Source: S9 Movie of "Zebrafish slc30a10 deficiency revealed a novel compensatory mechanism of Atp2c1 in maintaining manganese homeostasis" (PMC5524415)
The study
The authors use CRISPR/Cas9 to make zebrafish lines mutant for slc30a10, whose human counterpart encodes a manganese exporter linked to an inherited manganese disorder. They compare mutants with wild-type fish, with and without manganese added to the medium, and examine behaviour, tissues and gene expression.

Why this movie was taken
It is one of a set recording posture and movement of embryos after manganese exposure. This one shows a mutant (the paper mainly uses a line with a 10-bp deletion) kept in 250 µM manganese chloride for 24 h from 5 days post-fertilization and filmed at 6 days. It is a single view of one whole embryo in transmitted light, apparently through the stereo microscope named in the methods. There is no fluorescent marker; the colours are those of the animal and the lighting. No clock or scale bar is visible, and the real frame interval is not stated; many frames are repeats. In some tests the tail was touched with a soft tip; whether that was done here is not stated.

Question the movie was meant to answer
What are the posture and movement of a mutant embryo like after this manganese exposure?

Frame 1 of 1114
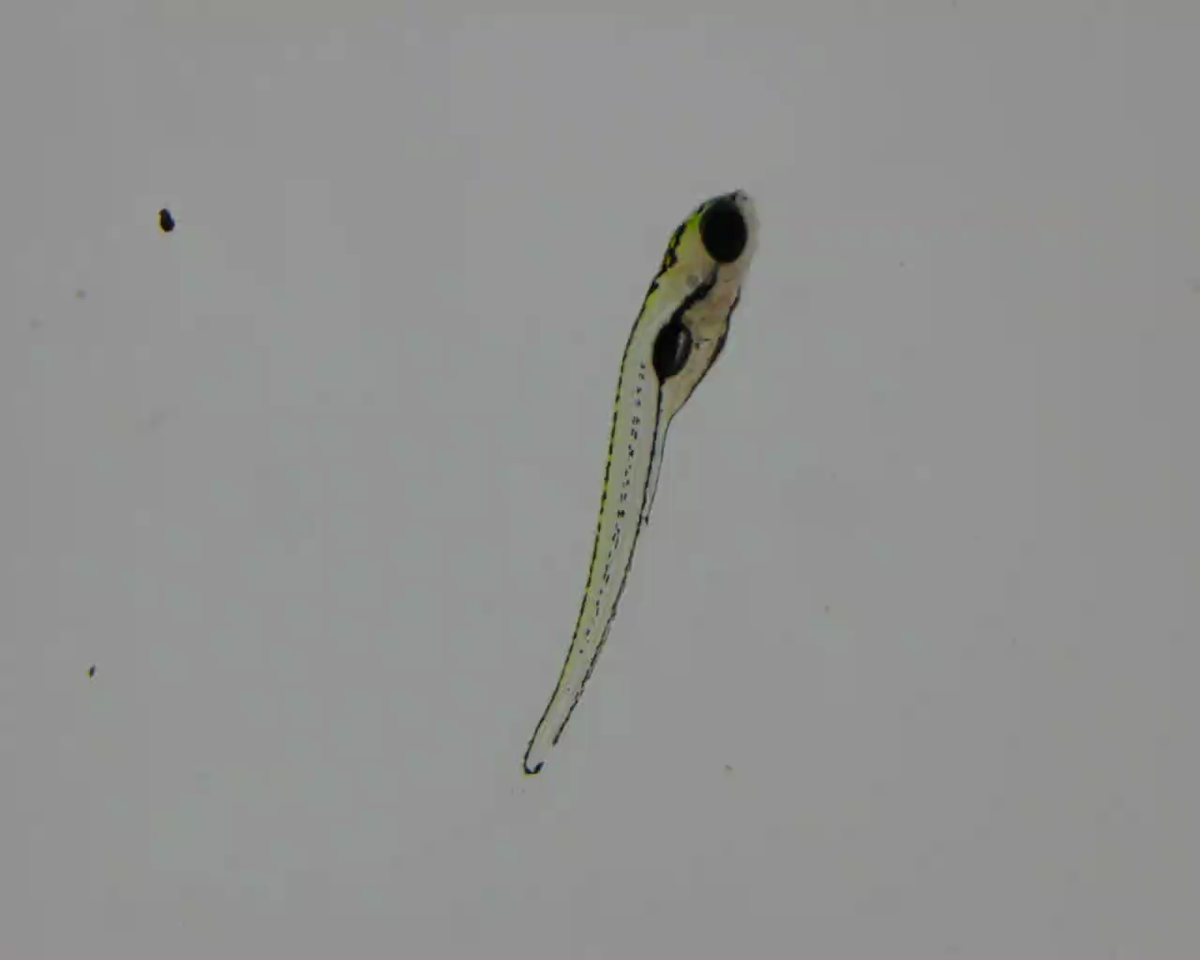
This larva, at 6 days post-fertilization, is a complete swimming animal whose posture is probably already failing. Reticulospinal neurons of the hindbrain normally drive spinal circuits that contract the left and right myotomes alternately. Otolith signals from the inner ear pass through vestibular neurons to trunk and fin muscles, holding the back uppermost, while the gas-filled swim bladder gives lift. Slc30a10 normally exports manganese from cells. In the mutant, a day in manganese chloride should therefore load tissues with metal, and other work on manganese excess points to the brain as a sensitive target. The movie tests whether this animal can still hold itself upright and swim.

The larva now shows its flank to the microscope: one eye, the ear behind it, and the back and belly in profile. If the view is from above, as in a stereo microscope, it is lying on its side. Its swim bladder is inflated, so simple failure to fill it does not explain the posture, which makes a balance or motor defect more likely. The trunk is nearly straight with a gentle bend, the melanophore stripes are orderly, and no gross malformation or swelling is evident. One still cannot show whether the larva is paralysed, resting or between swims.

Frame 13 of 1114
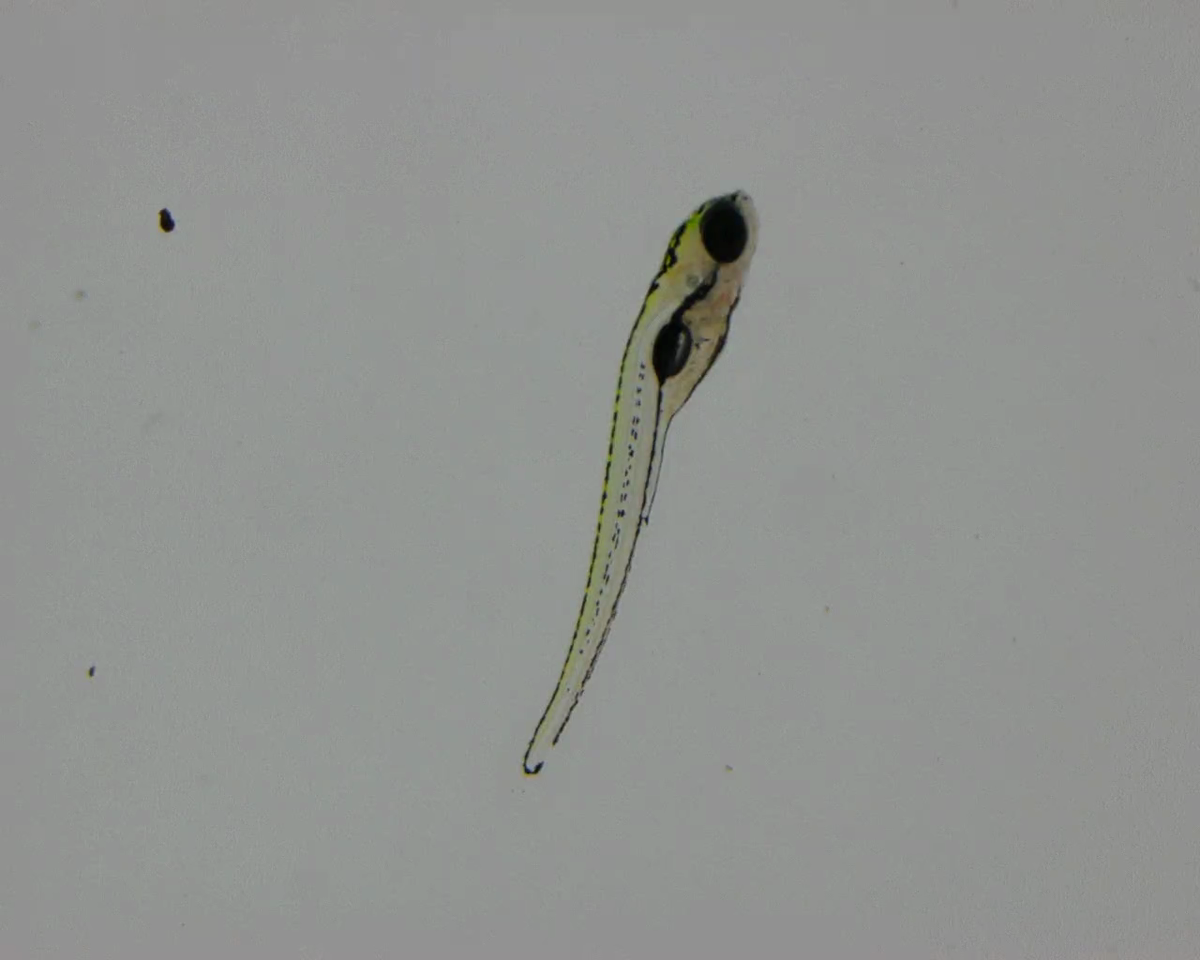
The larva stays on its flank and makes no visible attempt to right itself. From head to tail tip its outline is unchanged, with the same gentle bend in the trunk, so the myotomes produce no swimming stroke or detectable twitch. The eye and swim bladder also keep their positions, giving no sign of the body rolling back toward upright.

This is not yet evidence of paralysis. Zebrafish larvae of this age normally swim in short bouts separated by pauses, and this stretch may be very brief, with some frames repeated. Posture is the more telling feature: healthy larvae usually keep their backs uppermost even between bouts, so stillness alone would not explain lying on the side. The vestibular-to-motor pathway is probably failing to correct the roll, but whether the fault lies in sensing, central drive or muscle output remains open.

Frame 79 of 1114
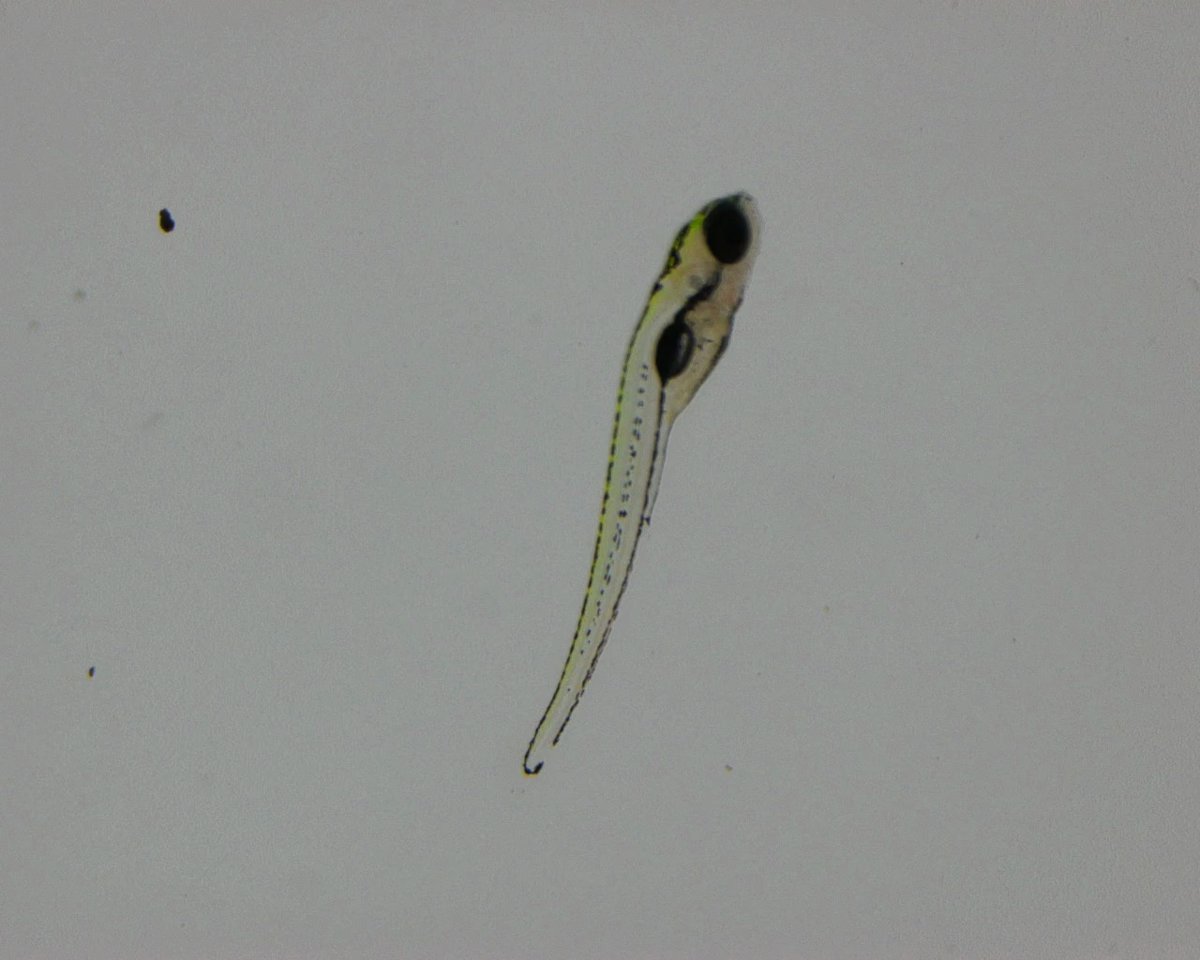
The larva still lies on its flank without swimming or righting itself, but its front half flicks slightly back and forth. The eye and swim bladder step together toward the belly side, back, and toward the belly side again, each step about 3% of an eye's width, ending about 6% belly-ward with the tail tip in place. Each picture is held for about 11 frames and each step is complete from one picture to the next, so this is not a slow drift. The steps shrink steadily toward the tail, as in a pivot about the tail. Weak, tremor-like contractions of trunk or fin muscle would rock a body this way; so would water nudging a front half lightly supported by the gas-filled bladder. In a companion movie (S10), another exposed mutant lying untouched on its flank holds its head about five times steadier, which favours this animal's own muscles, though weakly.

The side-lying posture also limits what the earlier stillness can tell us. Swimming muscles bend the trunk left and right, which in this animal means toward or away from the viewer, so a small twitch could be foreshortened and missed. A full bout should still displace the body, and none does here.

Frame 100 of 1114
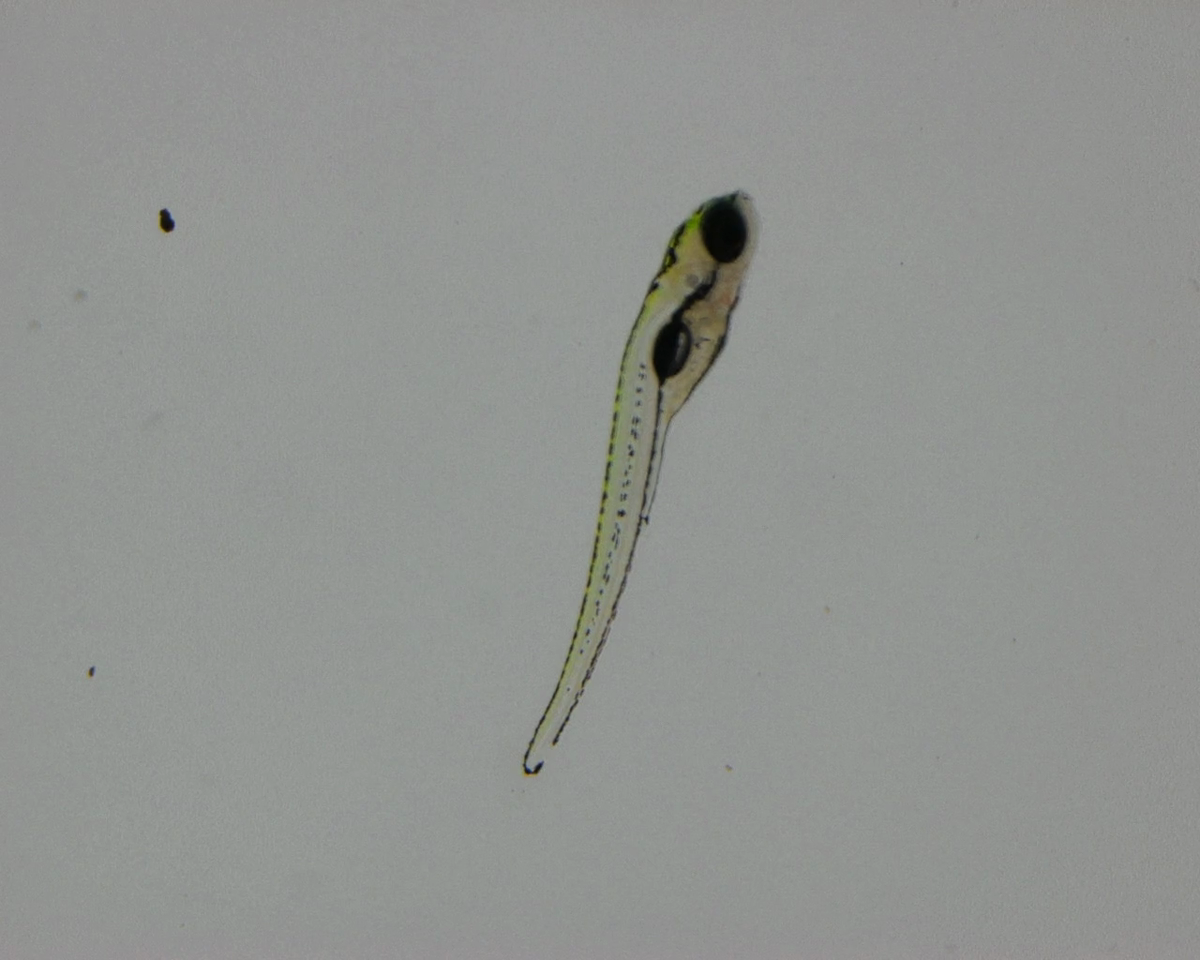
The larva still makes no swimming or righting effort, but its front half steps back again. In two successive steps the eye and swim bladder move together toward the back side, by about 5% of an eye's width in all, while the tail tip stays fixed and the fish remains on its flank. Swinging one way and then the other fits a weak tremor or passive rocking about a resting tail better than a steady one-way roll or a sustained contraction, although a weak muscle contraction relaxing could look similar.

The trunk muscle remains translucent, and the ear is still visible through clear head tissue. Dying larval tissue typically turns opaque, so the absence of swimming probably isn't due to widespread tissue death. That leaves impaired neural or muscle function, or simply a long pause, as explanations; the uncorrected roll still points to a balance or motor failure.

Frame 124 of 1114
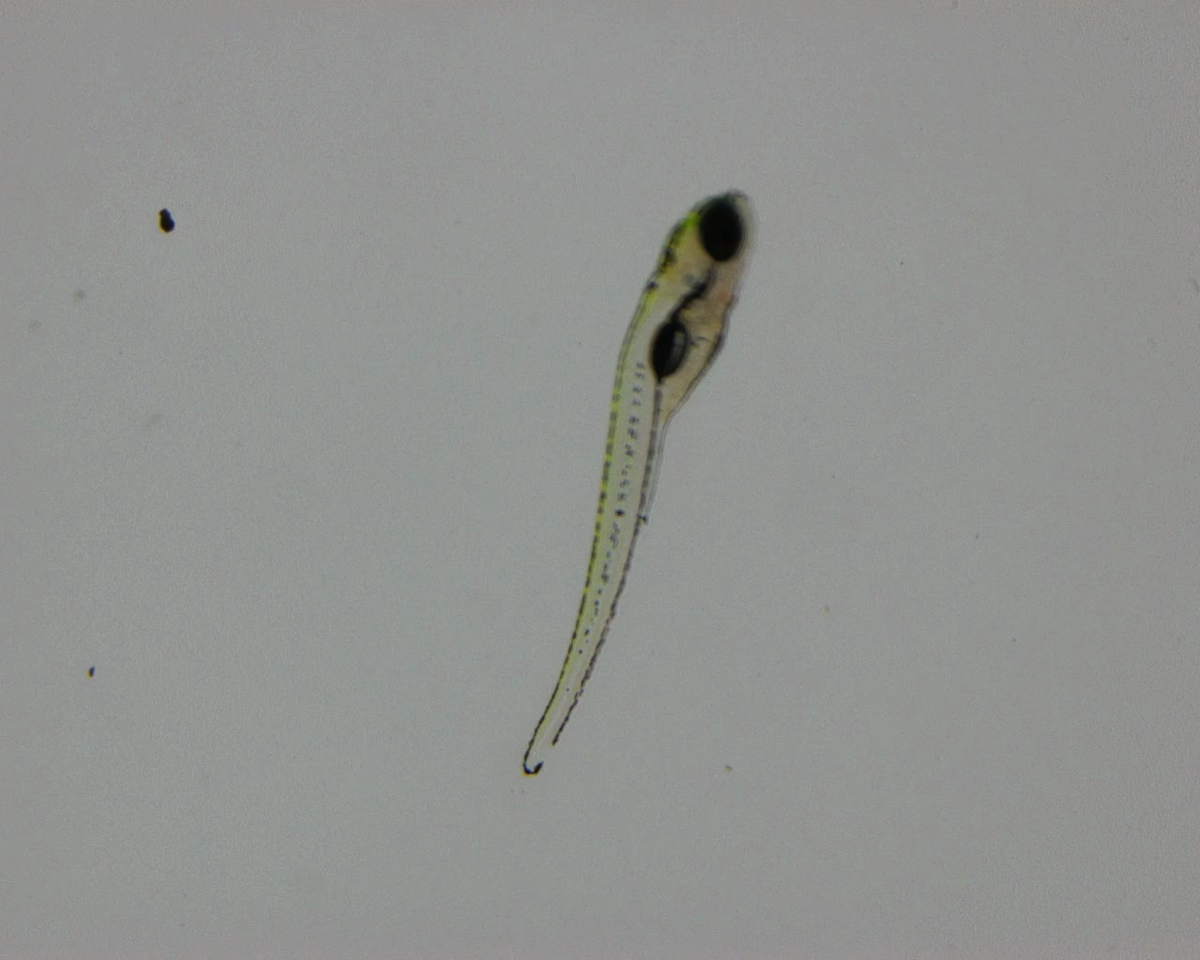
The larva makes its largest and most abrupt movement so far, probably a brief muscle twitch, but it neither swims nor rights itself. It holds still at first; then the head and front trunk jerk toward the back side by about 8% of an eye's width within a single step. The back stripe and flank melanophores smear into doubled outlines while the tail tip and nearby particles stay sharp. The smear is wider than the net shift and shrinks toward the tail, so the head swung through more than one position while the picture was taken, and neither camera shake nor defocus explains it.

This is larger than the earlier flicks and fits a short burst of spinal motor neuron firing that contracts some myotomes, or a pectoral fin stroke too small to resolve. Because swimming bends here point toward or away from the viewer, a lateral twitch pushing against the dish could show up as this small sideways shift. A water jolt or touch could also cause it, though no probe is visible. If it is a twitch, complete paralysis becomes less likely.

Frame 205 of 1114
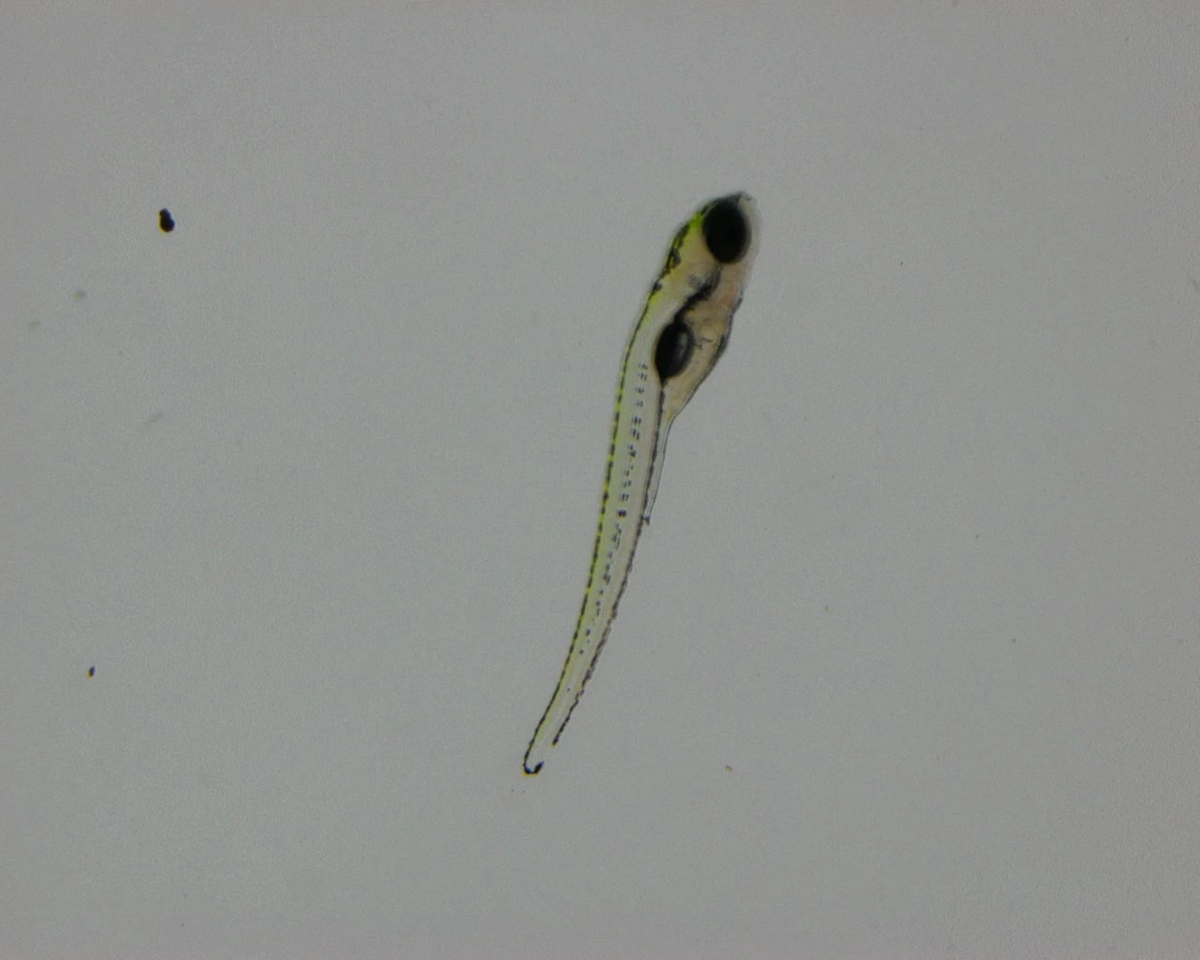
The larva stays on its flank and makes a second jerk, opposite to the first, which rights nothing. Head and trunk hold near their new position while the melanophore stripes sharpen over several pictures, so the agitation of the first jerk dies away. Then the eye and swim bladder jump toward the belly side, by about 9% of an eye's width in two steps, undoing that jerk while the tail tip stays put. In the first step the back stripe splits into separate parallel outlines, so the head again passed through more than one position while the picture was taken.

A single twitch normally relaxes quickly, so this delayed return is probably not its relaxation. A second weak burst of motor activity fits its abruptness, though a water pulse could do the same. The trunk shows no lasting bend. If muscle is responsible, some motor output survives but is too brief or weak to propel or roll the animal upright.

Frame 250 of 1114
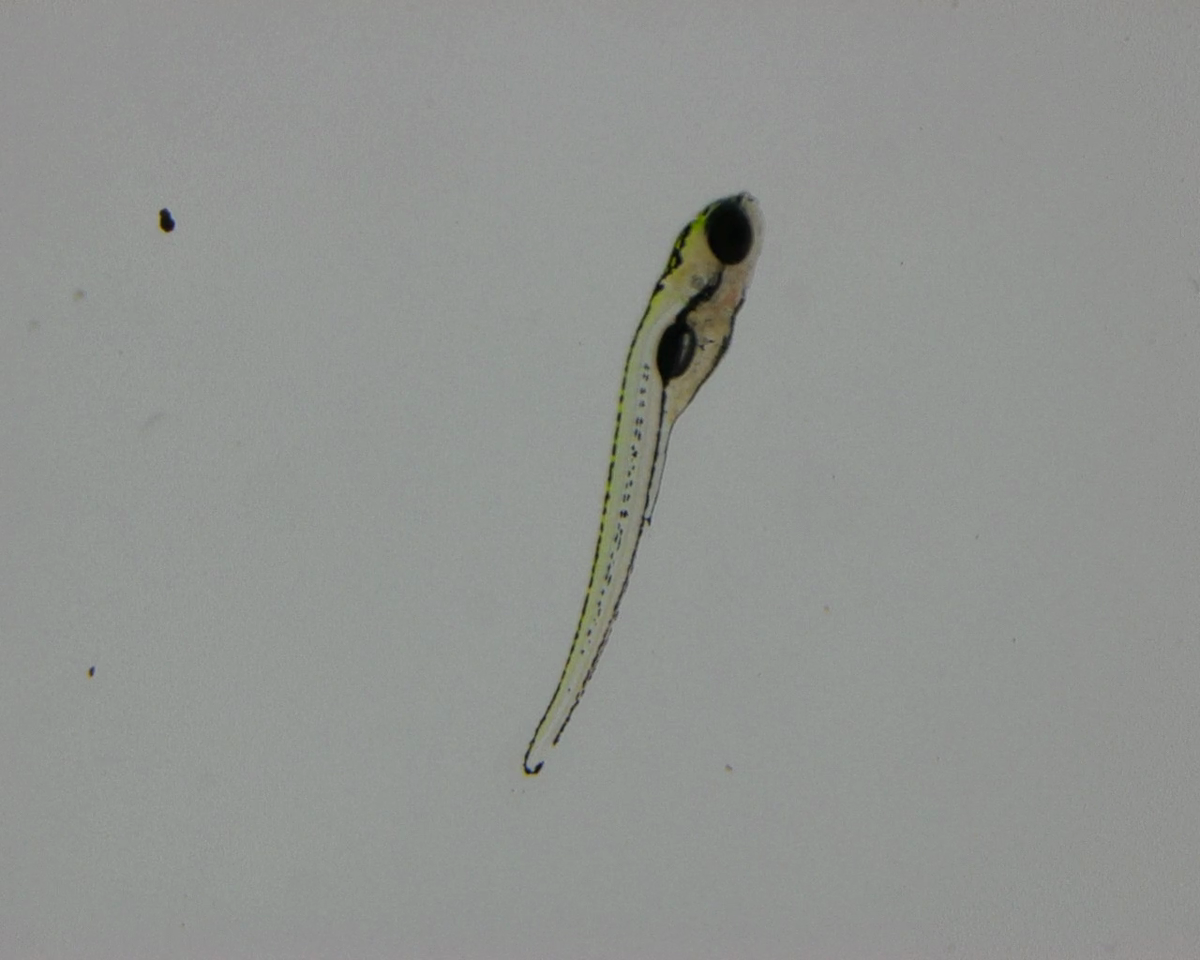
The larva, still on its flank, keeps shifting toward the belly side for most of this interval, with no swim bout or righting attempt. The eye moves in several small steps by about 7% of an eye's width, the swim bladder nearly as far, while the tail tip stays put. The back stripe and flank melanophores sharpen as this goes on, so each step is gentler than the last jerk. The melanophores stay paired even when sharp, so the pairs are real pigment cells, probably on the near and far flanks, and not smear.

A run of small steps in one direction isn't the rhythmic left-right alternation of spinal swimming circuits. It fits weak muscle activity that is dying down, or a body settling after the jerk, and these frames cannot separate the two. The balance system should still be detecting the roll if the inner ear works, yet no corrective movement follows, so the postural failure persists.

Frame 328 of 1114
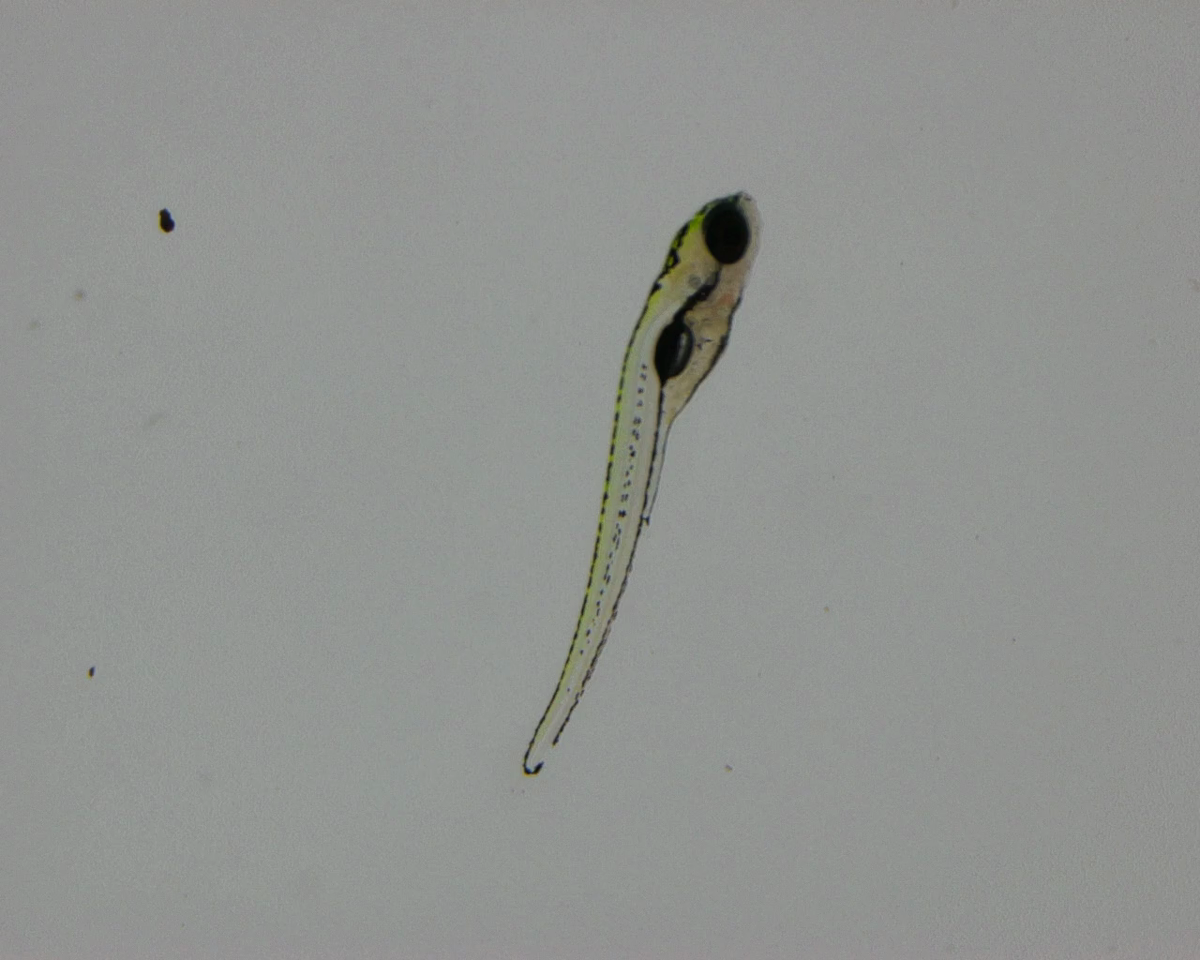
The larva steps partway back and then goes through its quietest spell so far, still on its flank, with no swim bout or righting movement. The eye and swim bladder first move toward the back side by about 3% of an eye's width; then the head holds almost still over several successive pictures. During that hold the back stripe, ear and paired flank melanophores become crisper than in any earlier picture, so even movement too fast to see as a shift has nearly stopped. The interval ends with one more small step toward the back, and the outlines soften again.

A pause followed by renewed flicking is what intermittent muscle activity would give. Steady vibration of the dish would not stop and start this way, although passing water movement could. The paired melanophores merge only as the outlines soften, so this is smear and not evidence of a roll. Either way, the larva recovers no upright posture even when it is calm.

